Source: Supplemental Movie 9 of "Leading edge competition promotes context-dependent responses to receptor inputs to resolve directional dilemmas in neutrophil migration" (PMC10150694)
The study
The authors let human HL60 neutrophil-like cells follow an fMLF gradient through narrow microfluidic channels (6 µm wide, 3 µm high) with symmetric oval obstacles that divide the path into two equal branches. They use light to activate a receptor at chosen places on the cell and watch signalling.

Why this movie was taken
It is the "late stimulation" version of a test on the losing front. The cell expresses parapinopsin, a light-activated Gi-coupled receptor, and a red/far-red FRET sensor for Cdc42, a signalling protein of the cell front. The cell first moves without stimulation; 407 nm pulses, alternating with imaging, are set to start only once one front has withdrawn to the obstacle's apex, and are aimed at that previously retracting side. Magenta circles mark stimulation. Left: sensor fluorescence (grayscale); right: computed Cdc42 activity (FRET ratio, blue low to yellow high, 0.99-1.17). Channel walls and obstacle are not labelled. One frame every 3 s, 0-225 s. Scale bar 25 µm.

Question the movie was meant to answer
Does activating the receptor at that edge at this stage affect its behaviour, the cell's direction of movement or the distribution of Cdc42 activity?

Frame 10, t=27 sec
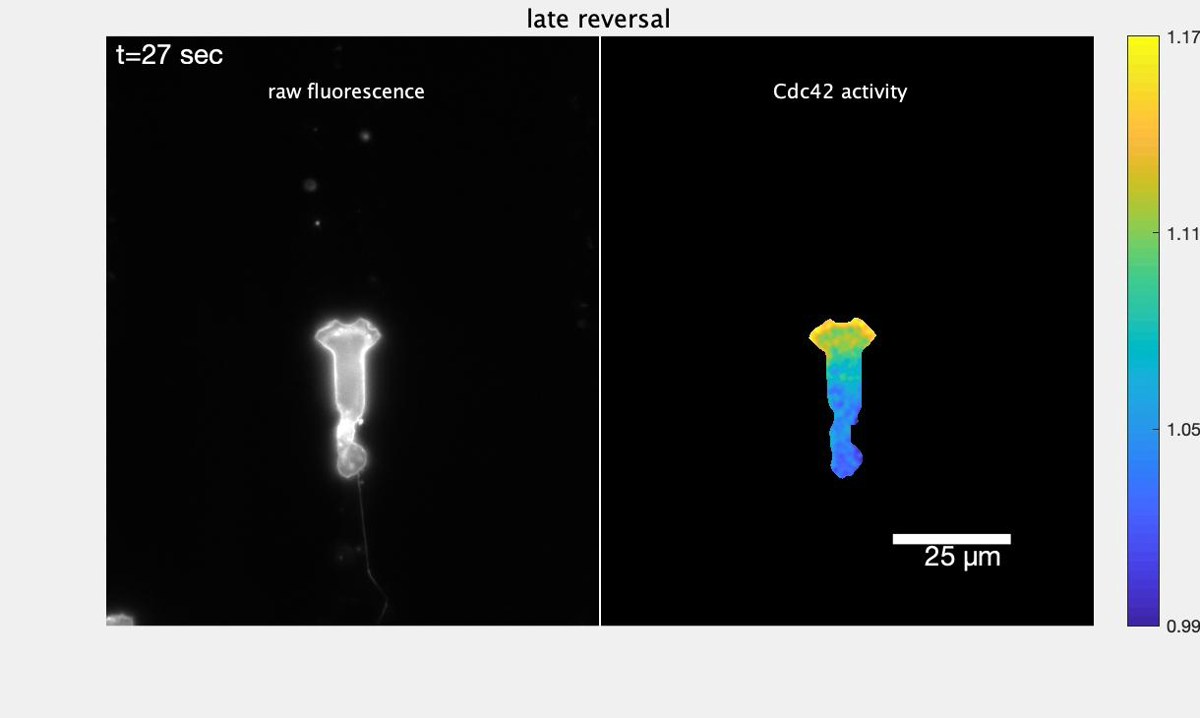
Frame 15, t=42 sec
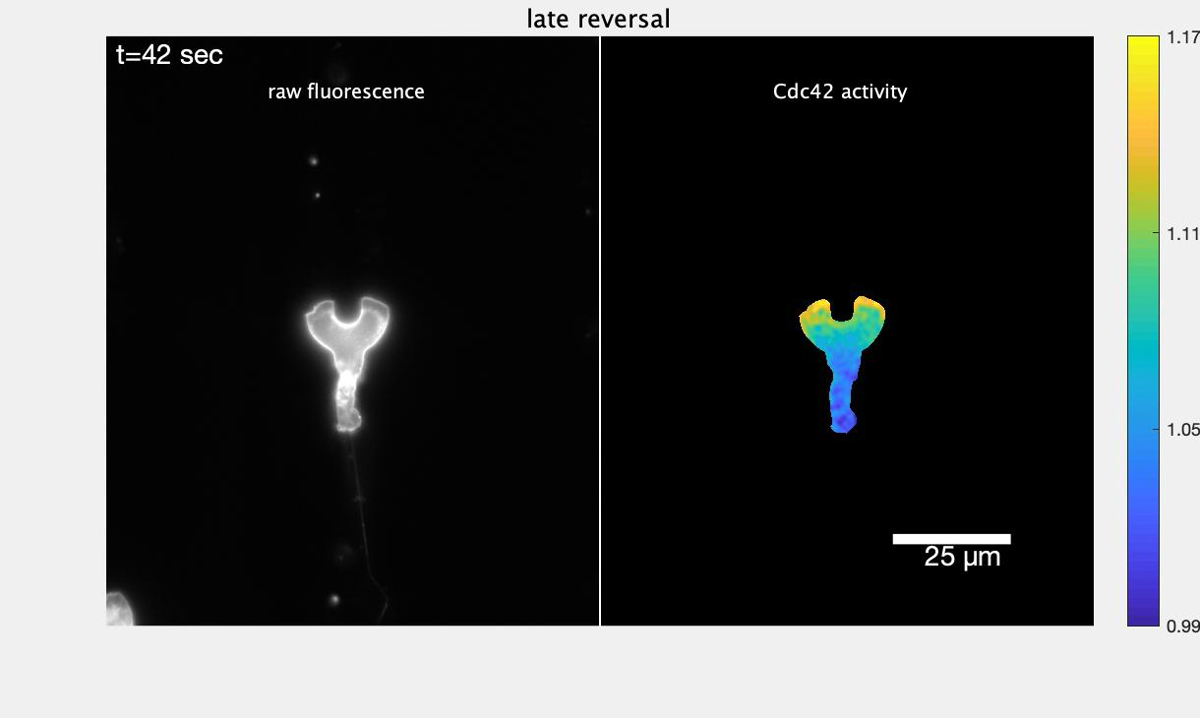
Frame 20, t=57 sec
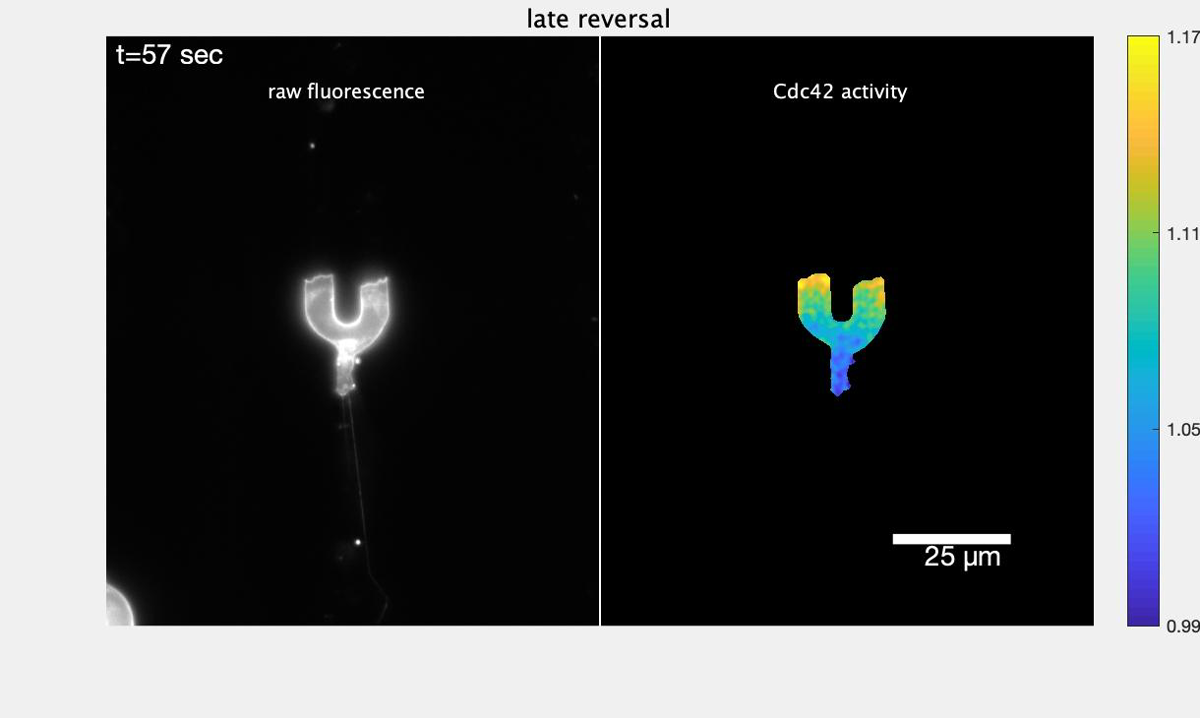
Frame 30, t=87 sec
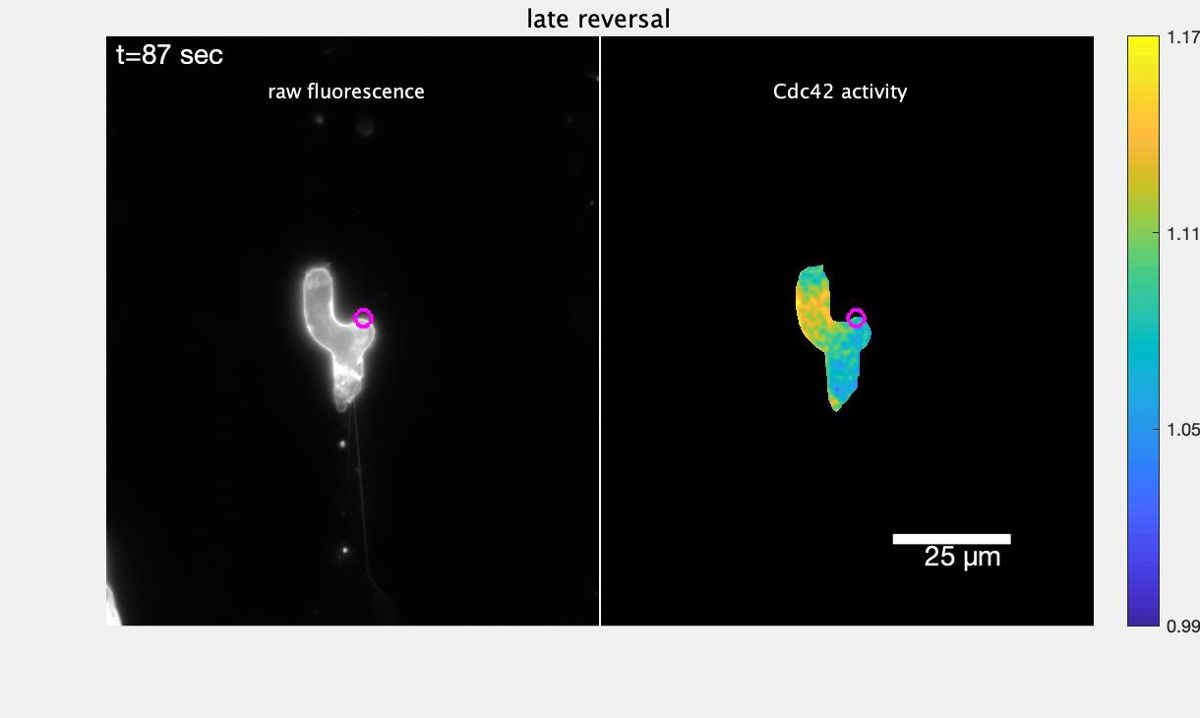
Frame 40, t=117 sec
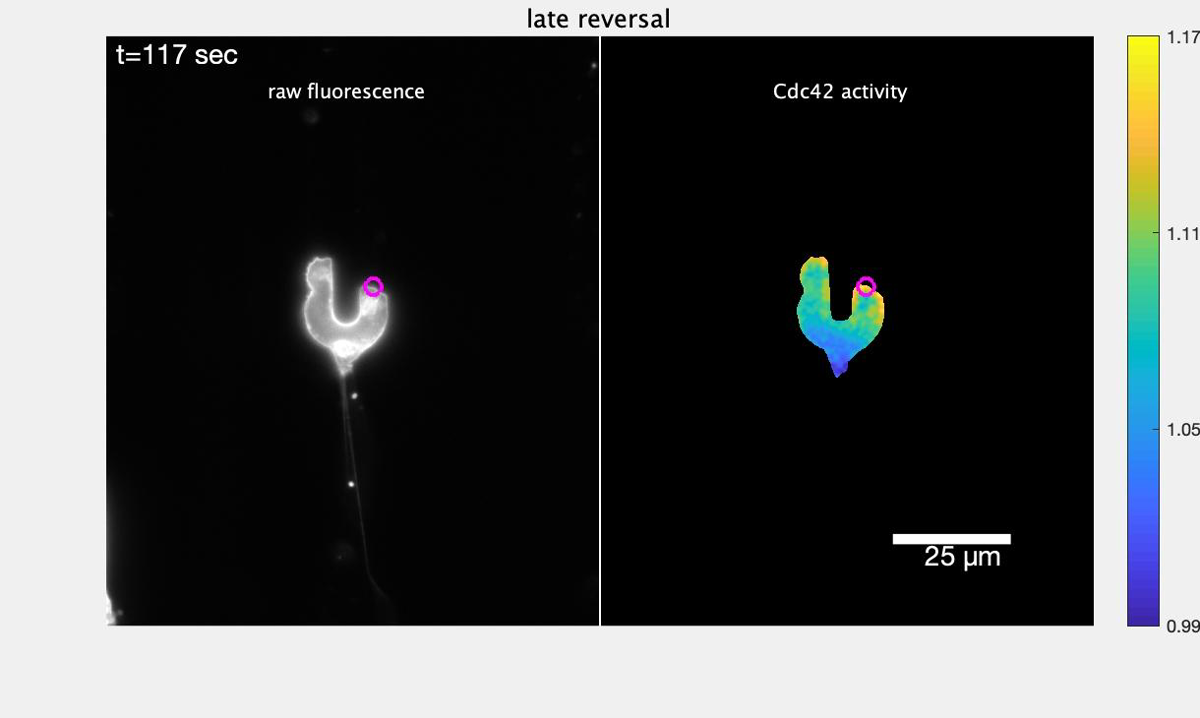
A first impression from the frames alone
A zone of high Cdc42 activity seems to move backward out of the winning front, round the obstacle apex and into the other branch. Frames: at 69 s Cdc42 activity is highest at the winner's tip. At 75-87 s the peak lies in the middle and base of that arm while the tip falls. At 90-96 s it spans the junction and reaches the stub, with the winner's tip near mid-body level. By 102-108 s both tips are high. The shift is very roughly 12-16 µm in about 25 s and begins before the first light mark at 84 s. Inference: the stimulated edge may have been revived partly by an active zone or wave spreading from the rival, with light capturing or amplifying it, rather than by light switching on a quiescent edge. Known: Cdc42/Rac-actin networks in neutrophil-like cells are excitable and can support waves. Alternatives are independent decay at the tip and light-driven rise at the stub that only look like movement, or local thickness changes. If real, it offers a different explanation for why late stimulation works.

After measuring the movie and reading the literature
Cell's active zone slides backward before light
In one white blood cell model that turned around after light pulses, the zone of active Cdc42 had already begun sliding from the tip of its winning arm toward the fork, as the cell stalled and recoiled, about 12-15 seconds before the first light mark; whether that zone helped wake the other arm is undecided.

What could not be tested comes first. No supplied movie shows an unstimulated cell with this sensor whose winning front stalls, or a control sensor, and the measurement meant to separate a zone arriving in the stub from light switching the stub on gave mixed answers. Everything about the time before light rests on one cell.

Neutrophil-like cells keep Cdc42 activity at the protruding edge. Here the cell had chosen the left branch and withdrawn the right arm, and was then lit on the withdrawn side. I asked whether the active zone travelled from winner to stub.

Along the left arm it did move. The brightest zone lies 19.5 um from the apex at 69 s, 15.0 at 75 s, 13.5 at 84 s, 9.9 at 90 s and 6.6 at 93 s, with separated bootstrap intervals at 69, 75 and 90 s. Its order survives removal of frame-wide changes. The first light mark is at 84 s, so about 6 of 13 um came before it.

The cell was recoiling at the time. The winning tip had stopped, the rear pushed back 3.2 um before light, and arm texture drifted rearward. The zone moved about three times farther than the texture; faster cortical flow was not measured.

The stub is undecided. Its positions rose together at 90 s, six seconds after the first mark, and its edge stood out from 93 s, as expected if light acted there. But the junction rose before it, the inner wall showed no gap at 90 s, and after mean subtraction stub-side peaks came in order, as expected if the zone arrived. The 3 s sampling and a frame-wide jump at 81 s leave both open.

Among the five other movies, one reversal (S7) shows a slower, uneven retreat of the peak from about 22 to 5 um, wholly under light. Four winners that kept going stay within 4.5 um of their tips, but none stalled. Losing arms are not a clean contrast: several show weak lags.

The paper reports that movement reverses before edge Cdc42 levels cross, and plots edge averages; Fig. 5C displays S7's pattern without comment in the passages read. The nearest work, PMC8595366, maps stepwise reversal in straight channels, where the old front's decline follows the light.

So: a real backward slide that began before light in one published example, making S9 an ambiguous single illustration of light-triggered reversal. Since few unstimulated cells reverse (Fig. 5B), light probably still mattered, and the group data are not challenged.

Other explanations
1. A self-propagating zone or wave that reaches and helps revive the stub (about 25%). For: the zone moves about 13 um from 69 to 93 s against about 4 um of texture drift; junction rises before stub; inner lane gapless at 90 s. Against: stub positions reach half-rise together at 90 s; the brightest zone stops near -5 um and fades; the lit edge has its own maximum from 93 s.
2. Passive carriage by backflow or retrograde cortical flow (about 15%). For: real rearward drift, about 30% of the zone's travel. Against: too slow; left-arm area held at 113 um2 during 78-87 s while the zone moved. Cortical flow was not measured separately, so it could be faster than the texture.
3. Two fixed regions, one fading and one rising (about 10%). For: fits the stub side. Against: intermediate positions peak in order in the winner arm and intervals at 69, 75 and 90 s do not overlap.
4. Optical artefact of thickness, frame-wide jumps or field gradient (about 5%). For: frame-wide jumps occur exactly at 81 and 90 s (1.083 to 1.097; 1.099 to 1.108), and ratio is anticorrelated with brightness at many positions (to -0.87 at the junction). Against: order survives mean subtraction; correlation is weak or positive (0.05 to 0.47) at -13.5 to -5.5 um; the static gradient is corrected in Methods. The junction's -0.87 means thickness cannot be excluded there.

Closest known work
Nearest: PMC8595366 (opened, passages), same sensor and opsin in straight channels, with average Cdc42 kymographs. Rear Cdc42 rises first, the old front falls later, direction flips at 27 s and Cdc42 crosses at 51 s; weakly polarised cells respond. What is left as new here, in 1 cell: the front's decline precedes the first light mark, and the peak is followed position by position back through an arm to a fork.
PMC8595684 (opened, passages): local opsin responses stay nearly constant beyond 6 um in control cells; mentions Cdc42 travelling waves in neutrophil-like cells when actin is depolymerised (its cited source not opened). Differs: here an intact migrating cell.
PMC7380942 (opened, passages): Rac1/RhoA waves from front toward rear in breast cancer cells. Same direction of travel; other GTPases, slow cells, no fork or light.
PMC10553818 (opened, passages): local negative feedback on Rac at the HL-60 front, a possible reason for a front to fail; no moving zone in the passages read.

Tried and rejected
- Frame-wide ratio jumps as the cause of the slide: rejected for the winner arm (order survives mean subtraction); not rejected for the junction's early rise at 81 s.
- Bulk drift as sole cause: rejected (about 4 um against about 13 um by 93 s). The same texture method reads -8.9 um in the extending right arm, so it detects motion.
- 'Losing arms always fade in place': not upheld as a clean contrast. Of 6 losing episodes, S8 and S5 stay within 3 um of the tip, but main (both losses, single readings of 6 um), S4 (9-10.5 um) and S6 (6-10.5 um) show lags; these occur at low levels (about 0.97-1.07) where peak position is weak.
- 'Stub rises first under light with a low gap' (the first reader's refutation): not met; the junction rose first and no gap is present in the inner lane at 90 s.
- Smooth wave across the junction: not supported by half-rise times, partly supported by mean-subtracted peak times.
- S7 is not monotonic: peak readings jump between 12.8 and 18.8 um at 264-354 s, and its tip retracts too.
- Automatic geometry placed the apex 18 px above the hand value; absolute positions are uncertain by about 4 um, and displacements are compared only within one geometry.

